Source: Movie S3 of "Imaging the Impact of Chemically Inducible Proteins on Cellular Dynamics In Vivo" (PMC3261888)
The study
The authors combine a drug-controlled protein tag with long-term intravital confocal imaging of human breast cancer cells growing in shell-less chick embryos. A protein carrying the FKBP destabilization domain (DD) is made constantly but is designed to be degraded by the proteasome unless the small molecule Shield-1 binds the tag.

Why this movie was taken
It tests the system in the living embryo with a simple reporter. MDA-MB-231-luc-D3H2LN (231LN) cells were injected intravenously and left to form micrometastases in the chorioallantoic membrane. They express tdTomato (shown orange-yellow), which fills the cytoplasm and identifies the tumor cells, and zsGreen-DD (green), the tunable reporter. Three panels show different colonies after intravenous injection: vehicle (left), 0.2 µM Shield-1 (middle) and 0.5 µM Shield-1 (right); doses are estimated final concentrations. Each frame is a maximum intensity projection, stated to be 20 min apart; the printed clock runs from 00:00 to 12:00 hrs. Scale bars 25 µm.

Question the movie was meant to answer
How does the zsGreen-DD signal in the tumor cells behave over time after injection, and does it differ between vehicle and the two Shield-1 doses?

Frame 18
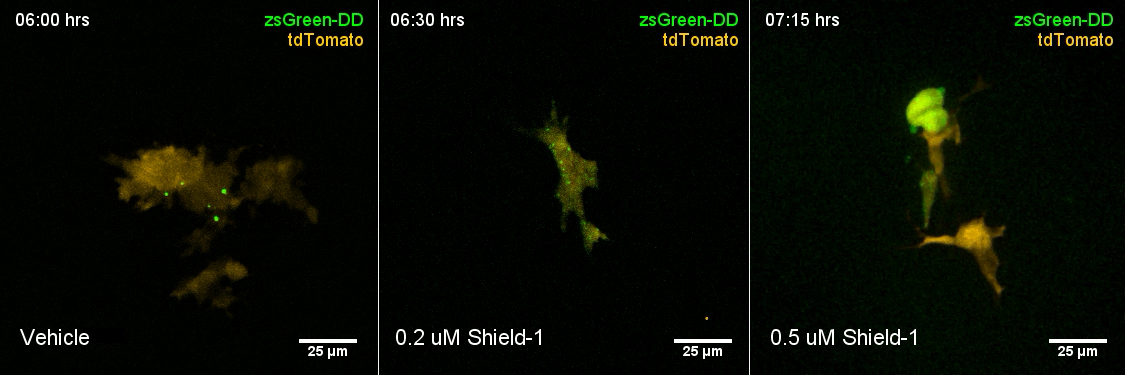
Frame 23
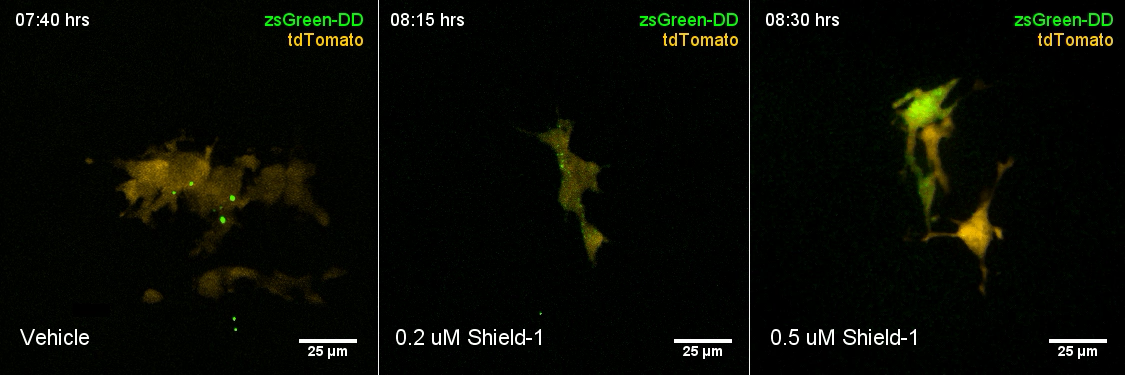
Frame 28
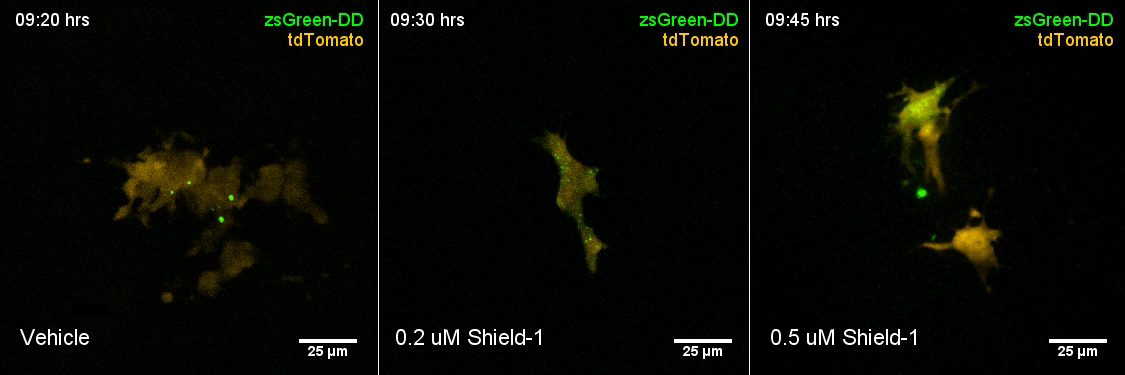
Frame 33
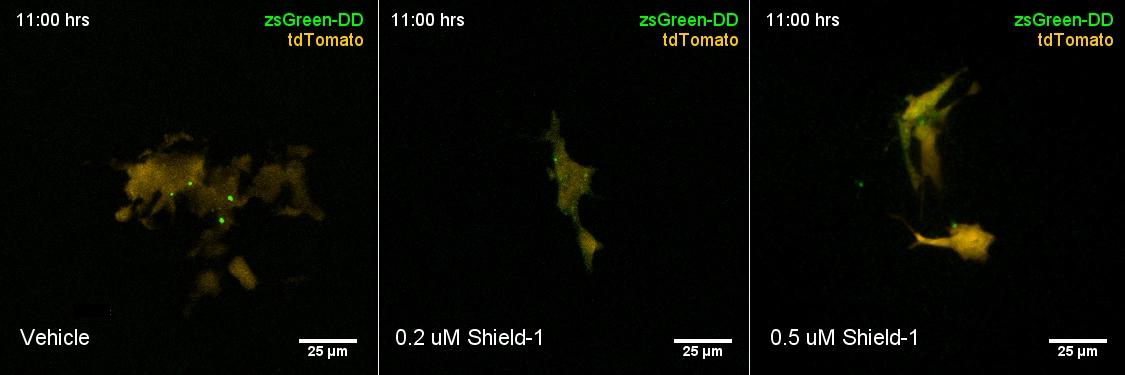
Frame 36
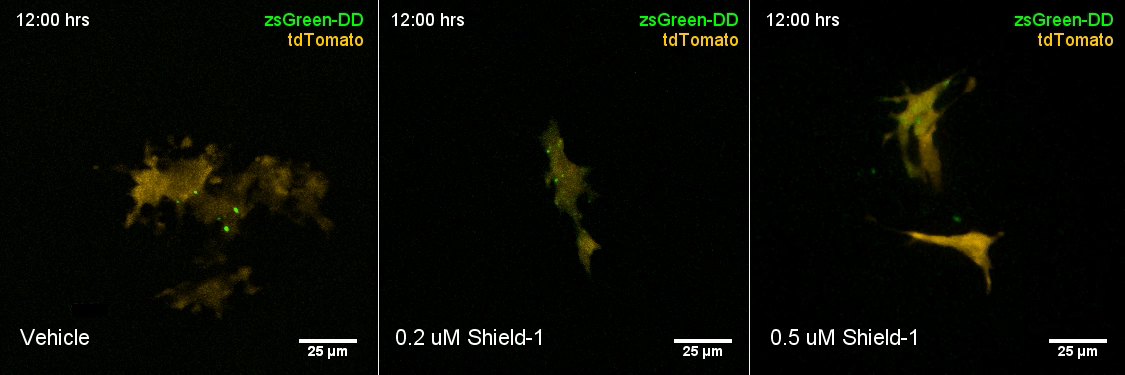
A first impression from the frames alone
A breaking process sorts its two reporters: one remnant keeps bright zsGreen-DD while losing tdTomato, beside a small tdTomato-rich body. Seen: the spindle carries both reporters until 8:30 and beads at 8:45. A small round tdTomato-rich body then sits beside zsGreen-DD-rich beads. By 9:00-9:45 the largest remnant is compact and bright in zsGreen-DD with little tdTomato, while the tdTomato body fades. Simple fragmentation of mixed cytoplasm should keep the ratio constant. Inference: the membrane may become leaky, so soluble tdTomato escapes while tetrameric or aggregated zsGreen-DD is retained. Alternatively, the proteasome may fail in a fragment cut off from its cell body, sparing the DD protein, or two overlapping cells may each contribute a piece. The first two readings would make the reporter ratio a marker of fragment death or lost proteolysis, not of Shield-1.

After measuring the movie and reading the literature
Stranded tumour cell fragment turns from orange to green
In one colony, a long process left behind by a dividing tumour cell broke into pieces, and its largest piece lost most of its orange label within about half an hour while keeping its green label, perhaps because the two fluorescent proteins last differently in a failing or engulfed fragment.

What is missing comes first. This is one breakage event in one colony, seen in compressed projections. No dye or marker shows that the fragment was dying, leaky or engulfed, so the cause is untested.

In the 0.5 µM Shield-1 colony a spindle-shaped cell carries both reporters. It rounds at frame 17 and divides at frames 18-20, leaving its lower process stretched toward a separate tdTomato-rich cell. At frame 24 this process beads, and by frame 26 a compact, bright green ball remains.

The movie draws tdTomato in orange, so green pixels contain both reporters. I separated them using the fixed colour of tdTomato-only cells. In the remnant, tdTomato fell from 17,988 to 5,209 between frames 24 and 26, while zsGreen-DD rose from 8,801 to 19,851. Part of that rise is material gathering into a ball: over the whole distal region zsGreen-DD rose 29% from frame 24 to 26, though 76% from the low value at frame 22, so some real gain is possible. tdTomato in that region more than halved, partly perhaps because processes retracted from it. Neighbouring cells kept their tdTomato, and the remnant ended close to the crosstalk level of purely green beads.

The 'sorting' claim fails: 0 of 2 fragments stayed red. The small orange body also lost tdTomato and turned relatively greener, though its last values are near noise. It may come from the neighbouring cell, or have moved between exposures; green-only and orange-only pieces also lie side by side at the dividing cell at frames 18-19.

The best inference is ordinary: the red protein disappears faster than zsGreen in a failing or engulfed fragment. The nearest paper, PMC9384993, found ZsGreen nearly stable for six hours in cell lysate while DsRed, tdTomato's ancestor, and others fell severely in two, and ZsGreen persisted best in phagocytes. It did not test tdTomato, and the loss here is faster. Leak is a serious rival, although in pyroptotic cells proteins escaped regardless of size (PMC10611922). Proteasome failure cannot explain the loss of untagged tdTomato, though it might help the tagged protein persist.

Against the idea, red debris in sampled frames of Movie S1 stays red and detached vehicle bodies stay orange, but neither was shown to be dying. No repeat was seen in 0 of 3 other movies, which were only sampled.

The source paper does not report the event, and Figure 6C skips these times. The lesson is modest: green-only debris should not be read as high drug exposure. Raw stacks with a membrane dye, a phagocyte marker and an untagged zsGreen control would decide.

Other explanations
1. Leak of tdTomato (about 54 kDa) with retention of tetrameric or aggregated zsGreen-DD, about 25%. For: fast loss of tdTomato. Against: in pyroptotic cells 5-200 kDa proteins left with no size restriction (PMC10611922), so aggregation would be needed. Untested.
2. Overlapping cells or movement between channel exposures, about 15% for the remnant. For: zsGreen-only and orange-only pieces sit side by side at the dividing cell at frames 18-19; the orange body starts at Z/R 0.07. Against: the remnant holds both channels within about 2 px over five frames while R falls. For the origin of the orange body alone this is as likely as not.
3. Proteasome failure sparing the DD protein, about 5% as the main cause. Against: untagged tdTomato is what is lost. For: Z persists or rises in the fragment while the parent's Z falls, so it could contribute. Untested.
4. Green autofluorescence of dead material or a chick phagocyte, or bleaching, focus or other display effects, about 10% together. Against the display part: steady neighbours. Autofluorescence cannot be excluded.

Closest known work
Nearest, PMC9384993 (opened): same - ZsGreen outlasts DsRed and other fluorescent proteins in lysate and in phagocytes holding tumour material. Differs - separate single-colour lines, no tdTomato, no DD tag, no single fragment followed live. Left as new: only the live view of one fragment, with two proteins in it, changing ratio in about 30 min.
PMC10611922 (opened): same - soluble protein leaves a cell corpse. Differs - macrophage pyroptosis, no size selection, which counts against a simple size leak.
PMC3261888 (source, opened): same movie, overall zsGreen kinetics only.
PMC7617726 (migrasomes) and PMC4358226 (tdTomato tumour antigen uptake): seen only as search results, not opened.

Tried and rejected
Rejected: sorting into one red and one green piece (the orange body also loses tdTomato); bleaching, focus or rescaling as the main cause (neighbours steady; the background step at frames 21-22, a check, precedes the loss). Not rejected: a true gain of zsGreen-DD, since box Z varies from 19.6k to 34.6k over frames 22-26.
Against my reading: the remnant's R rises slightly at frame 29 (4171 to 4766) and box R at frames 27-28; G reaches 251-252 (near saturation) at frames 28-29, so Z there is a lower bound; box R may fall partly because processes retract; the frame 26 small bead gave R/Z 0.68, well above the floor, probably because the aperture touches the orange arm; at frame 19 a green-only strip at the dividing cell was not followed as a fragment, and the pieces there look yellow-orange by frames 20-23, so it does not repeat the effect.
A first script failed on an import. Ten searches found no published two-reporter fragment of this kind.

